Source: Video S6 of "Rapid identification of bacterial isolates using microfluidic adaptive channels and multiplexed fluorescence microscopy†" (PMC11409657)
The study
The authors build a two-layer PDMS-on-glass device in which a pressurised control layer squeezes a flow channel to a very small height, and use it to collect bacteria from dilute suspensions for fluorescence imaging, species identification and antibiotic susceptibility testing.

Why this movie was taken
To test the device as an imaging flow cytometer for susceptibility testing. E. coli MG1655 were treated with ciprofloxacin (0.5 mg/L, 30 min), then fixed, so they are not alive or growing, stained, diluted to 1 × 10^5 per mL and flowed through the chip under pressure (control layer 2 bar, channel 1 bar). Red is Nile red (membrane); green is DAPI (nucleoid). Single panel, wide-field inclined illumination, 100× objective, 33 ms exposures with alternating 405 and 532 nm laser pulses. Frame interval and flow direction are not stated. Scale bar 5 µm.

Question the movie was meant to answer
What happens to stained cells as they enter this part of the channel over time, and how do their membrane and DNA signals look?

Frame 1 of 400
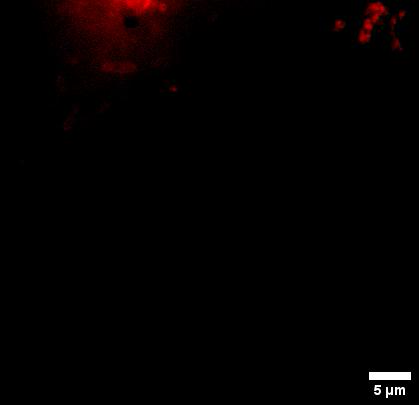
The cells here are fixed *E. coli*, so they can't grow, swim or respond. Flow and contact with the channel walls will decide where they go, while their shape and staining preserve their state after 30 minutes of ciprofloxacin. Nile red fluoresces strongly in lipid and should outline the envelope; DAPI binds DNA and should mark the nucleoid. In living *E. coli*, ciprofloxacin traps gyrase and topoisomerase IV on cut DNA. The resulting breaks trigger the SOS response, which blocks division, and treated nucleoids often compact near mid-cell. The experiment asks whether cells squeezed into a shallow channel can be held near the focal plane long enough to show that change.

At the start, almost no cells have been captured: most of the channel is empty, as expected from so dilute a suspension. Nile red marks irregular clumps and a diffuse haze along one edge, with no clear DAPI signal, so this material is probably lipid debris, dye aggregates or dye taken up by PDMS, although clumped, damaged cells can't be excluded. One faint body about 4 µm long within the haze has the size of a rod-shaped cell, but without a visible nucleoid its identity stays open. Ciprofloxacin's effect on DNA can't yet be judged.

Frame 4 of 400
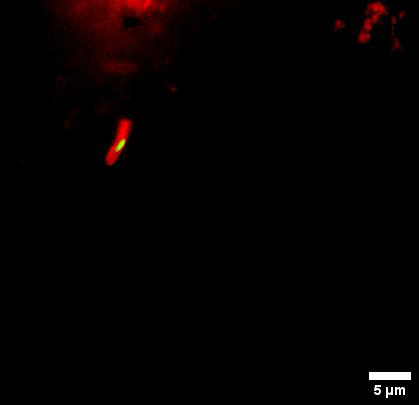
Flow has delivered the first clear *E. coli* cell, and the shallow channel is now slowing or trapping it. The rod is absent in frame 2 and present in frame 3. By frame 4 its lower pole has barely moved while the rest has swung around it, as if that pole is caught on a wall and flow is turning the free end. The slight bend could be real flexing under load or movement during exposure.

Nile red fills the whole rod, about 6 µm long, rather than only outlining it, because wide-field imaging superimposes the membrane above and below. DAPI marks a single compact nucleoid, about 1.5 µm long, near mid-cell, leaving both ends without visible DNA. Its absence in frame 3 probably means the cell arrived between the alternating laser pulses, not that the DNA changed.

One condensed nucleoid in a fairly long, undivided cell fits ciprofloxacin's DNA breaks and SOS division block, but one cell without an untreated control can't establish this.

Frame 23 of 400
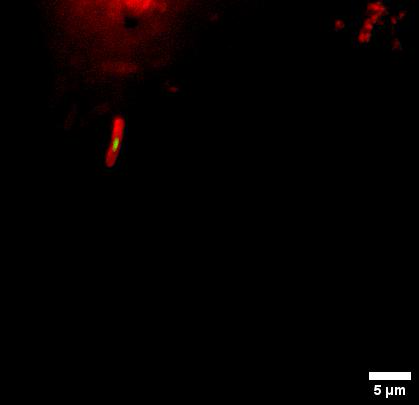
The cell is now held. It swings a little further about its lower pole, its free end moving roughly 0.8 µm, mostly by frame 7, and then barely moves. This suggests drag and wall contact have come into balance, with the rod probably aligned to local flow or wedged between floor and roof. No further cell arrives, as expected at this dilution.

The slight bend persists after the swing stops, so exposure blur no longer explains it; the rod is either curved from growth or fixation, or held flexed by the squeeze. The nucleoid turns with the envelope and stays near mid-cell, still a single compact mass, consistent with DNA fixed in place.

DAPI dims gradually and its outline looks slightly smaller. In a fixed cell under repeated 405 nm pulses, bleaching is likelier than further compaction. Nile red fades mainly in the anchored half, perhaps because that half is tilted out of focus or lit less evenly, though dye loss is possible.

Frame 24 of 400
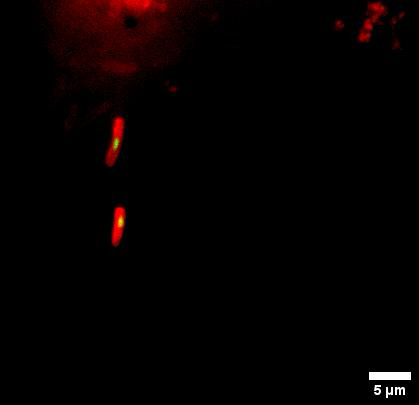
A second *E. coli* cell has arrived, and flow has probably laid it along the same path as the first. It was absent in frame 23. Now it lies nearly in line with the held cell, about 5 µm away pole to pole, which suggests the local flow runs along their shared axis, though not in which direction. Its sharp outline means it moved little during the exposure, so it is slow or already caught; one frame can't tell which.

This rod is shorter, about 4.7 µm, and undivided, with one compact DAPI mass about 1.5 µm long. That repeats the ciprofloxacin-like pattern, still without an untreated control. Its nucleoid sits off-centre, toward one pole and one side. The cell may have shifted between the two laser pulses, since the stationary first cell shows no such offset, but true asymmetry is possible.

Nile red is bright along most of the newcomer, consistent with the first cell's dim half having lost signal locally, though cells may also stain differently.

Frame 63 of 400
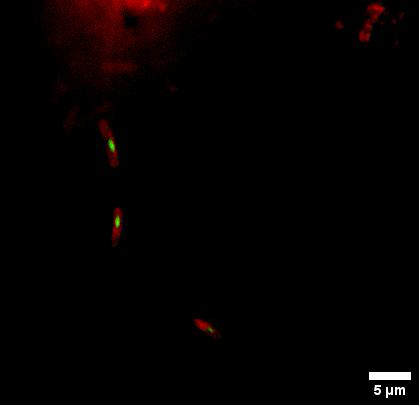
Flow is still turning captured *E. coli*. The first cell keeps its pose through frame 37, then swings about 25° in frames 38–39 and stays there, so a weak contact probably slipped or the flow shifted. Both poles move, the lower about 0.5 µm, so that pole was not as firmly anchored as I suggested. The cell stays curved the same way after turning, which favours built-in curvature.

The second cell is held. Its nucleoid is centred across its width one frame after arrival, so the sideways offset was probably motion between pulses; a slight offset toward one pole persists.

Nile red drops strongly in both held cells, probably by bleaching or by dye washing out, while DAPI stays clear, so the earlier DAPI dimming was not a lasting trend. Both nucleoids remain single and compact.

A third, shorter cell arrives obliquely in frame 62, with its small, off-centre DAPI first visible in frame 63, again as if it came in between laser pulses. Its angle weakens my inference of a shared flow axis.

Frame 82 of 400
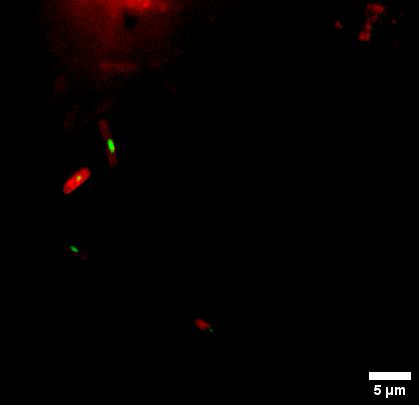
Flow has delivered a fourth *E. coli* and, probably, dislodged the second, so capture here is reversible. From about frame 70 the second cell creeps sideways by about 0.7 µm while its lower end fades, as if that end tilted out of focus and its contact loosened. Between frames 81 and 82 it leaves its place, and a dim rod with a compact nucleoid lies about 6 µm away, turned obliquely. This is most likely the same cell, because its Nile red is weak while recent arrivals have been bright. A swap with another faint cell can't be excluded.

The fourth cell, about 4.3 µm long, arrives in frame 64, shows its DAPI one frame later and stays put, its Nile red fading by about a third. That bright start supports signal loss during residence in the older cells. Its DAPI is a single small spot that dims, which may mean strong compaction, weak staining or poor focus.

The first cell holds still. Its nucleoid and the second cell's both brighten by roughly 40–50% before the second lets go, arguing against steady DAPI bleaching and suggesting that cells here can rise or tilt into focus without their DNA changing. The third cell's far half fades, probably through tilt.

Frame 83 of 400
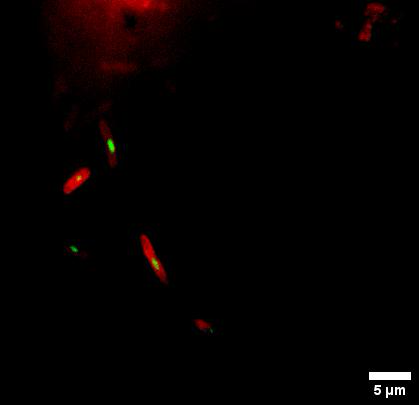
Flow has brought in a fifth *E. coli*, and the shallow gap has slowed or caught it between its already held neighbours. It was absent one frame earlier. Its sharp outline, and a nucleoid lying within the envelope without sideways offset, suggest it moved little between the two laser pulses. The other cells keep their poses, so its arrival dislodged none of them. The faint rod also stays put, so if it is the displaced second cell, it has been caught again.

The newcomer is the longest so far, about 6.7 µm, with no visible constriction and a single compact DAPI mass about 1.5 µm long. That again fits DNA compaction with division blocked by ciprofloxacin. The nucleoid sits somewhat toward the lower pole, where the envelope looks narrower and dimmer; tilt may contribute, or the DNA may really be off-centre.

Its strong Nile red beside the long-held first cell's weak signal again supports dye loss or bleaching during residence, though staining may also vary between cells.

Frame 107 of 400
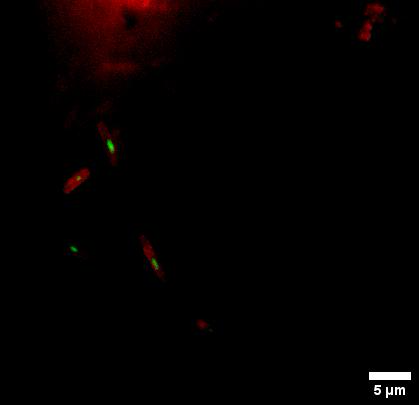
The five captured *E. coli* stay held, so the squeeze gives long, stable views of each cell, but their membrane signal does not last. In the fifth cell Nile red falls by about two thirds and becomes patchy, while DAPI stays in place and dims by only about a third. Simple defocus should weaken the two signals more equally, so bleaching or dye loss is likelier, with some DAPI bleaching too. The cell's apparent shortening is probably its ends fading below detection. The fourth cell, held longer, keeps more Nile red, so residence time alone doesn't set the loss; uneven illumination or differences in dye retention may contribute. The third cell loses both signals, which still allows tilt or defocus.

The fifth cell's nucleoid remains single, compact and nearer one pole, so motion between pulses is unlikely to explain that offset. DNA compaction thus remains readable after the envelope fades, useful for judging ciprofloxacin.

At frame 107, faint Nile red appears beside the first cell, whose upper end has shifted slightly. A new cell may be touching it, but no separate nucleoid is visible.

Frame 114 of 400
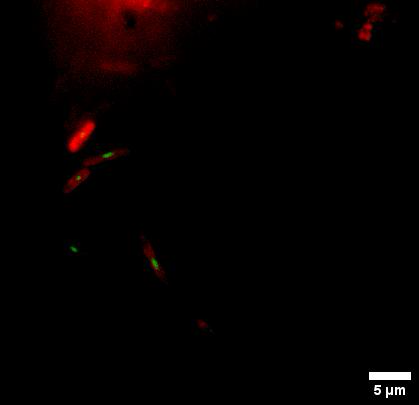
Flow has pressed a sixth fixed *E. coli* against the first, and the pair has then come apart, showing how a neighbouring cell can disturb capture. By frame 108 the newcomer lies alongside the first cell with its own DAPI mass about 1 µm from the first cell's nucleoid, so the faint Nile red at frame 107 probably was its arrival. The pair then holds through frame 112, turns together in frame 113 and is separate by 114.

The first cell has swung about 90° but its nucleoid has moved only about 1 µm, suggesting a pivot near mid-cell, perhaps once added drag or pushing broke its wall contact. A bright rod about 4.3 µm long now lies roughly 4 µm from the newcomer's earlier site. It is probably the same cell, although its weaker DAPI means tilt, defocus or replacement by a seventh cell can't be excluded.

The first nucleoid stays single and compact through the rotation. The other captured cells hold their places.

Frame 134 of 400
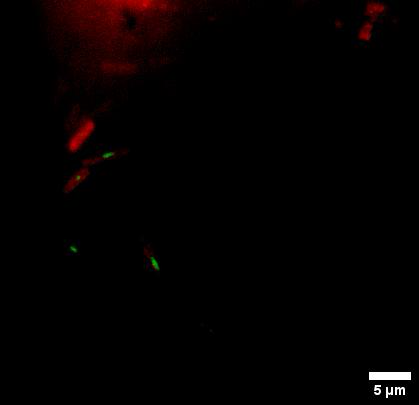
Flow has stopped rearranging the captured *E. coli*: the first, fourth, fifth and sixth cells keep their positions and angles throughout, and the displaced second cell's nucleoid stays put too. The first cell has settled into its new orientation after the collision, and no further arrival is evident.

Nile red keeps fading, but unevenly. The fifth cell loses most of its envelope signal, especially around its lower pole, while its compact nucleoid remains sharp and in place. The DNA now seems to sit at the end of a short cell, but only because the rest has dropped below detection. The first cell fades too, whereas the fourth changes little. The third fades in place until almost undetectable, so it was probably not swept away.

The sixth cell dims modestly and its weak DAPI becomes hard to see, perhaps through slight defocus or bleaching. The clumps and haze stay nearly constant, perhaps because they hold more dye or receive less light, so bleaching and dye washout both remain possible.

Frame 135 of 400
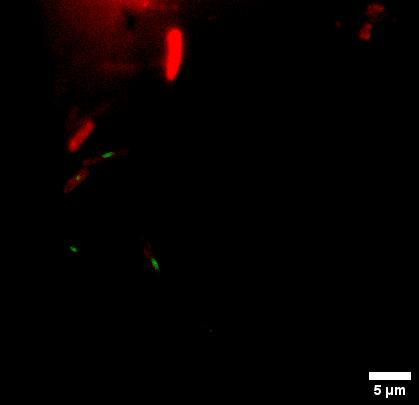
Flow has brought in another *E. coli*, probably the seventh, beside the membrane-dye haze and well away from the cells already held. It was absent one frame earlier. Its fairly crisp outline suggests slow movement or capture, but one frame can't show whether it will stay. The rod is about 6.5 µm long, slightly curved and without visible constriction, consistent with division blocked by ciprofloxacin. Its apparent width, near 2 µm, is probably inflated by very bright Nile red and blur.

No DAPI is visible. The cell may have arrived between the two laser pulses, as the first cell probably did, or its nucleoid may be weak, defocused or masked by Nile red; DNA loss can't be inferred.

The held cells keep their poses and nucleoids. Nile red in the haze, clumps and sixth cell holds its level as this very bright cell enters, within ordinary flicker. The display is therefore not rescaled by bright arrivals, so the earlier fading still reads as real loss of signal.

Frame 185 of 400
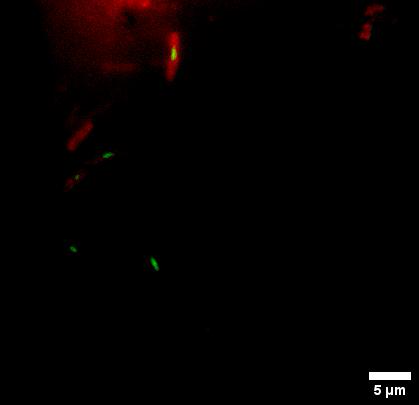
The seventh *E. coli* was captured on arrival and stays within about a fraction of a micrometre of that place, so the squeeze holds even a newly delivered cell firmly. Its DAPI appears in frame 136, one frame after its envelope, which shows that the missing signal at frame 135 came from arrival between laser pulses and not from missing DNA or masking by Nile red. The nucleoid first glares over about 3 µm, then settles to a single compact mass, about 1.7 µm long, near mid-cell in an undivided rod about 6 µm long. This repeats the ciprofloxacin-like pattern, still without an untreated control.

Its Nile red falls steadily and the rod appears narrower as the glare fades, so its earlier 2 µm width was indeed inflated. The first, fourth and sixth cells also dim, and the fifth loses its visible envelope, while the haze and clumps change much less. Changing illumination alone therefore can't explain the fading; bleaching or dye loss from thin membranes is likelier, with the haze perhaps replenished from a larger dye reservoir. The nucleoids mostly persist, though the fourth cell's weak DAPI dims. No further cell is evident.

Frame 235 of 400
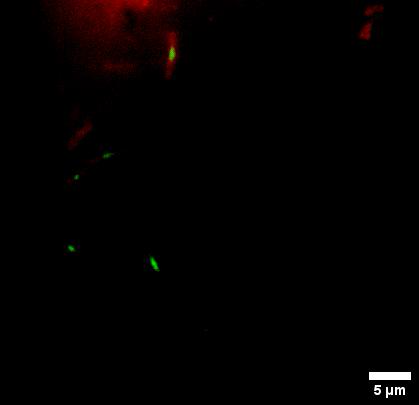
Flow delivers no further *E. coli* and none escapes, so the squeeze holds every visible cell in place. What changes is the dye. The sixth and seventh cells lose about half of their Nile red in a smooth decline, and the fourth cell's envelope is almost gone. The clumps hardly fade and the haze dims by only about a fifth, so weaker excitation can explain little of it. Bleaching or dye loss from thin membranes fits better.

DAPI lasts far better: each visible nucleoid remains a single compact mass. The fourth cell's small spot stays clear, so its earlier dimming was not progressive. One of the two cells with no visible envelope, the one with the smaller nucleoid, dims until about frame 219 and then brightens roughly threefold by frame 221, just as its DNA shifts about 0.3 µm. The fixed cell probably tilted abruptly back into focus. DNA shape thus stays readable, but cell length and division state no longer do in the most faded cells.

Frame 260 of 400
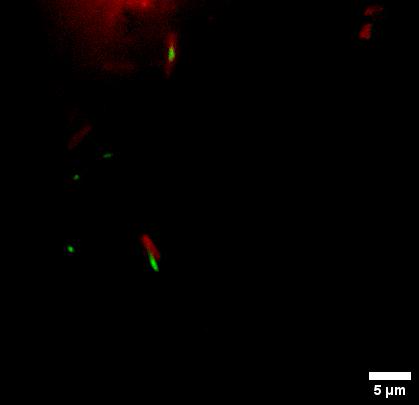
Flow has brought a bright, probably eighth, *E. coli* up against a held cell, ending a long spell without arrivals. The newcomer is absent through frame 257 and present at 258, its visible envelope about 3.5 µm long. It lies nearly parallel to a bright nucleoid whose own envelope had faded, probably the fifth cell's. The rod sits slightly to one side and overlaps only the nucleoid's near end, so the two signals probably belong to different cells. That nucleoid has not moved, which argues against the old envelope simply returning to focus. The held cell may have acted as an obstacle, as the first cell seemed to for the sixth.

The newcomer shows almost no DNA at frame 258, but from frame 259 a weak DAPI extension reaches about 1 µm from the near end of the held nucleoid into its envelope. It is probably the newcomer's own dim nucleoid, delayed because the cell arrived between laser pulses, though it merges with its neighbour's DNA and can't be outlined.

The other cells stay put. The sixth and seventh lose a little more Nile red, while DAPI still marks single compact nucleoids, the first cell's being dim and fluctuating.

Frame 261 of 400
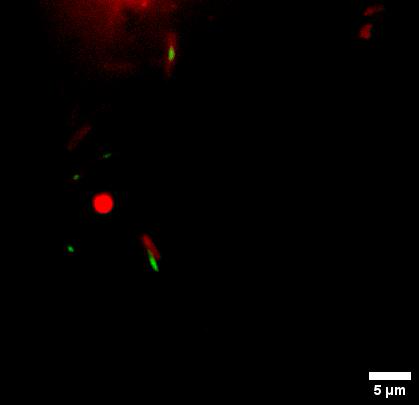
Flow has brought in a round, Nile red-rich body that doesn't look like the rod-shaped *E. coli* captured so far. Absent one frame earlier, it now sits among the held cells, about 2.5 µm across and nearly circular, with no visible DAPI. It could be a lipid or dye droplet, perhaps with silicone oil shed from the PDMS, or a rounded, wall-damaged cell, or a rod standing on end, though an upright rod would need a gap several micrometres high. Its saturated signal probably inflates its size. Several cells here have shown Nile red one frame before DAPI, so arrival between laser pulses could hide any DNA. It shouldn't be counted as a ciprofloxacin-treated cell on this evidence.

The held cells don't shift, and their nucleoids stay compact. The eighth cell remains in place, and its weak DAPI still shows as an extension of the neighbouring nucleoid, not as a separate mass.

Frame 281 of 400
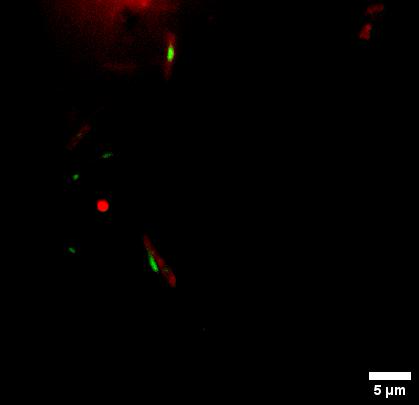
Flow has brought another rod, probably a ninth *E. coli*, against the fifth and eighth cells, adding to the idea that held cells obstruct later ones. It arrives in frame 271, about 4 µm long and partly overlapping the eighth, so the pair now looks like one longer filament. Its weak DAPI mark stays near mid-cell, suggesting its own small or poorly stained nucleoid. Its Nile red soon dims, like that of earlier arrivals. The eighth's weak DAPI persists beside the fifth's bright nucleoid, still without a clear gap between them.

The round body shows a small DAPI spot in frame 262, one frame after its Nile red, and the spot fades over frames 262–267 without moving. Bodies this bright in Nile red show no such signal on arrival, so leakage is unlikely. A rounded *E. coli* or a rod standing on end, holding a little DNA, is now at least as plausible as a droplet, though a droplet carrying DNA debris remains possible. Its outline shrinks from about 2.5 to 1.4 µm, quickly then more slowly, probably as saturated glare recedes with bleaching or dye loss.

The other cells stay held. The displaced second cell's small nucleoid dims late in the interval, and faint DAPI flickers back in the sixth.

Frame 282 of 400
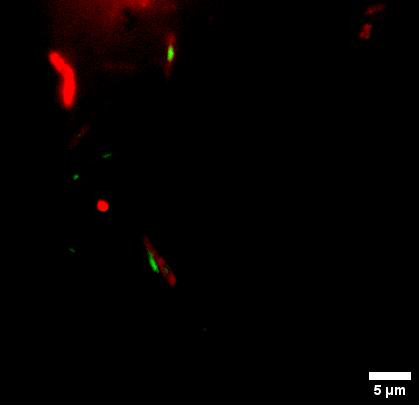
Flow has brought in at least one more *E. coli*, lodging between the membrane-dye haze and the sixth cell. It is absent one frame earlier and now appears as a sharply bent body, about 7 µm along its length, made of a shorter, narrower limb of about 3 µm and a longer, thicker one of 4 to 5 µm. The kink, with a change in width at the joint, suggests two cells touching end to end, perhaps an incompletely separated pair. One long cell flexed against an obstacle or curved before fixation remains possible, so it can't yet be counted as a division-blocked filament.

Saturated Nile red probably inflates its width and could hide a septum. No DAPI is visible, most likely because it arrived between laser pulses, as with the seventh cell.

The held cells don't move, and the sixth cell's faint envelope keeps its level within flicker. The displaced second cell's small nucleoid continues a sharp dimming that began one frame before this arrival, so the newcomer didn't cause it; the held cell probably tilted out of focus again.

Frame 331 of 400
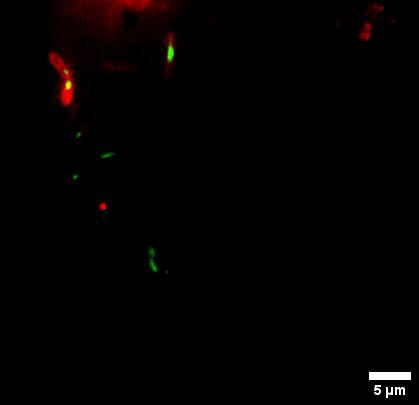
The squeeze holds the bent body in place, and its DNA now shows that it is probably two *E. coli* joined or touching end to end. From frame 283, one frame after arrival, DAPI marks two compact masses, a small one in the narrow limb and a brighter one in the thick limb, about 1.6 µm apart across a slight waist. Both lie near the joint. In living *E. coli* given a dose like this one, DNA gathers at mid-cell, and in cells already forming a septum it stops as two masses beside it (PMC12462666). The bent body could be such a dividing pair, though two cells that met by chance fit too. A single division-blocked filament now fits less well.

The fifth, eighth and ninth cells' group loses its remaining Nile red. As the fifth's nucleoid dims, the eighth's weak DAPI resolves into a second spot beside it, at about the middle of the eighth's former envelope, which confirms that the eighth carries its own DNA. DAPI also brightens in the first, sixth and seventh cells but fades below detection in the displaced second cell by about frame 320, suggesting focus or tilt rather than DNA change.

The round body shrinks to about 1 µm and shows no lasting DAPI after its early spot, so a small rounded or upright cell and a droplet both remain possible.

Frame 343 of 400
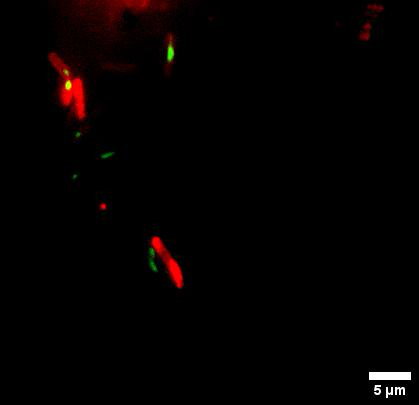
Flow is delivering *E. coli* faster than in the quiet middle of the movie, and both newcomers lodge against cells already held. This strengthens the idea that captured cells help catch later ones. The first, a straight rod about 5 µm long, appears in frame 332 alongside the bent pair's thicker limb and stays put, leaving the pair unmoved. It carries a weak DAPI mark about 1 µm long, roughly a third of the way from one pole, clear of the bright nucleoid next door. The mark fades into the background by about frame 340 while Nile red stays saturated. The rod therefore probably has a small, weakly stained or poorly focused nucleoid, with bleaching or slight defocus hiding it soon after arrival.

The second appears only at frame 343, beside the fifth and eighth cells' nucleoids, without shifting them. It is about 7 µm long with a narrower, dimmer stretch off-centre, so it could be two cells end to end, an unequal constriction, or one long cell unevenly in focus. DAPI isn't visible yet, and its division state stays open.

The older nucleoids remain compact and in place, while Nile red in the bent pair fades further.

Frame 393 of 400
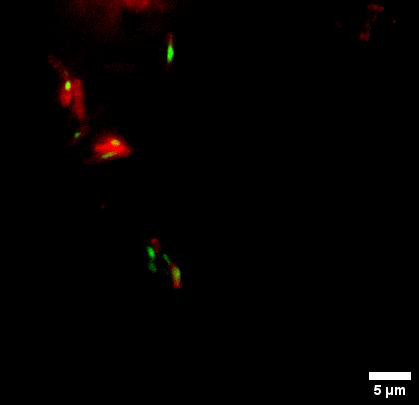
Flow keeps piling *E. coli* onto held cells, so the catch now grows as overlapping groups. The long rod reveals its own slender nucleoid within its dim stretch in frame 344, one frame after arriving. DNA spanning that region favours one undivided cell over two touching ends. In frame 353 faint Nile red bodies appear beyond its lower end, and in frame 354 another cell, with a strong DAPI mass, lies across that end, so the overlap now complicates the reading.

In frame 371 a bright arrival covers a held nucleoid whose envelope had faded, probably the first cell's, adding a second compact DAPI mass. From about frame 376 the group's Nile red spreads and roughly doubles by frame 392, against the general fading, while both DAPI masses stay put. The rise is gradual, so a slow shift of the cell's out-of-focus part, or spreading lipid or dye, fits better than one further arrival. The fourth cell's small nucleoid dims steadily before it drops out at frame 372, so bleaching or defocus is likelier than being swept away.

The straight rod beside the bent pair shows no DAPI now that its weak early mark has gone. The narrow limb's DAPI also nearly vanishes, and the round body fades almost completely with no further DAPI spot, so a missing DNA signal in a long-held body doesn't prove missing DNA.

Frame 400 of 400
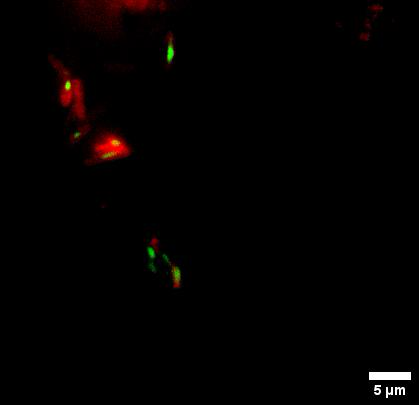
The captured *E. coli* stay where the squeeze and their neighbours hold them: no cell arrives, leaves or turns, and every visible nucleoid keeps its place and compact shape. Small changes in Nile red and DAPI are little larger than frame-to-frame flicker. The brightest group, with its two DAPI masses, has nearly stopped brightening. Because it grew gradually and its DNA masses stayed two in number, slow defocus, or lipid or dye spreading around the cells, explains that growth better than more cells arriving; the frames can't separate these.

The straight rod beside the bent pair still shows no DAPI, but its weak mark on arrival means it shouldn't be counted as DNA-free.

The movie ends with cells clustered around earlier captures. Their DNA is mostly readable, but many envelopes are faded or overlapping. Single compact nucleoids in mostly undivided cells fit ciprofloxacin's DNA damage and division block, but these frames have no untreated control, and fixation rules out watching the response itself.

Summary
Flow carries fixed *E. coli* into a shallow channel, where wall contact and earlier captures stop them. Times are frame numbers because the interval isn't stated. The field is nearly empty at frame 1; the first cell arrives at frame 3 and four more by frame 83. Early holding is reversible: the second cell is probably displaced at frame 82, and the first swings about 90° at frames 113–114 after a sixth touches it. The seventh arrives at frame 135. No new cell appears in frames 136–257; from frame 258, arrivals lodge mostly against held cells, leaving overlapping groups by frame 400.

Nile red is bright on arrival, then fades in almost every held cell, probably by bleaching or dye loss; one late group instead brightens gradually (376–392). DAPI often follows Nile red by one frame, as expected for cells arriving between laser pulses, and usually lasts longer. Weak nucleoids can still fade out: those of the fourth and displaced second cells, visible at frame 281, are missing by frame 400. Since ciprofloxacin acted before fixation, changes here reflect movement, focus and dye.

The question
The movie answers this partly. Cells arrive sporadically, are often caught within a frame or two, and mostly stay, with occasional pivoting or displacement (frames 3–23, 38–39, 82, 113–114). Later cells gather on earlier ones (258–400). Nile red initially fills the rods but later fades, sometimes hiding cell length and division state (135–281). DAPI usually shows one compact mass about 1–2 µm long, often near mid-cell (frames 4, 82, 185, 281), though some signals stay weak, fluctuate or disappear. In living *E. coli* at a similar dose, most cells compact their DNA at mid-cell or beside a septum by about 30 minutes, whereas most cells before treatment show two separate nucleoids (PMC12462666). The pattern here fits that response, but without untreated cells stained the same way it can't establish susceptibility. Overlap prevents a reliable final count.

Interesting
1. Held cells seem to catch later ones (frames 108, 258–271, 332–371). They may obstruct flow or present sticky envelopes, but every arrival lands on the same side of the field, so the channel's shape could also funnel cells there. I am moderately sure of the clustering, but not its cause. Test: compare landing sites with random placement within that region and repeat with passivated walls, inert rods and living cells.

2. Two bodies that later look DNA-free show weak DAPI just after arriving: the straight rod beside the bent pair (frames 332–336) and the round body (262–267). The rod probably holds little or poorly stained DNA, perhaps degraded after ciprofloxacin breaks; the round body could be a rounded or upright cell, or a droplet carrying DNA debris. I am fairly sure the signals are real, but not of their cause. Test: use a second DNA dye, weaker 405 nm light and focal stacks, with and without ciprofloxacin.

3. The bent body has two DAPI masses near its joint from frame 283. Ciprofloxacin may have drawn DNA toward a septum that kept the two masses apart, as reported in living cells (PMC12462666), or two cells may have met by chance. Confidence is low. Test: label septa and chromosome origins, and image living cells before fixation, with and without drug.

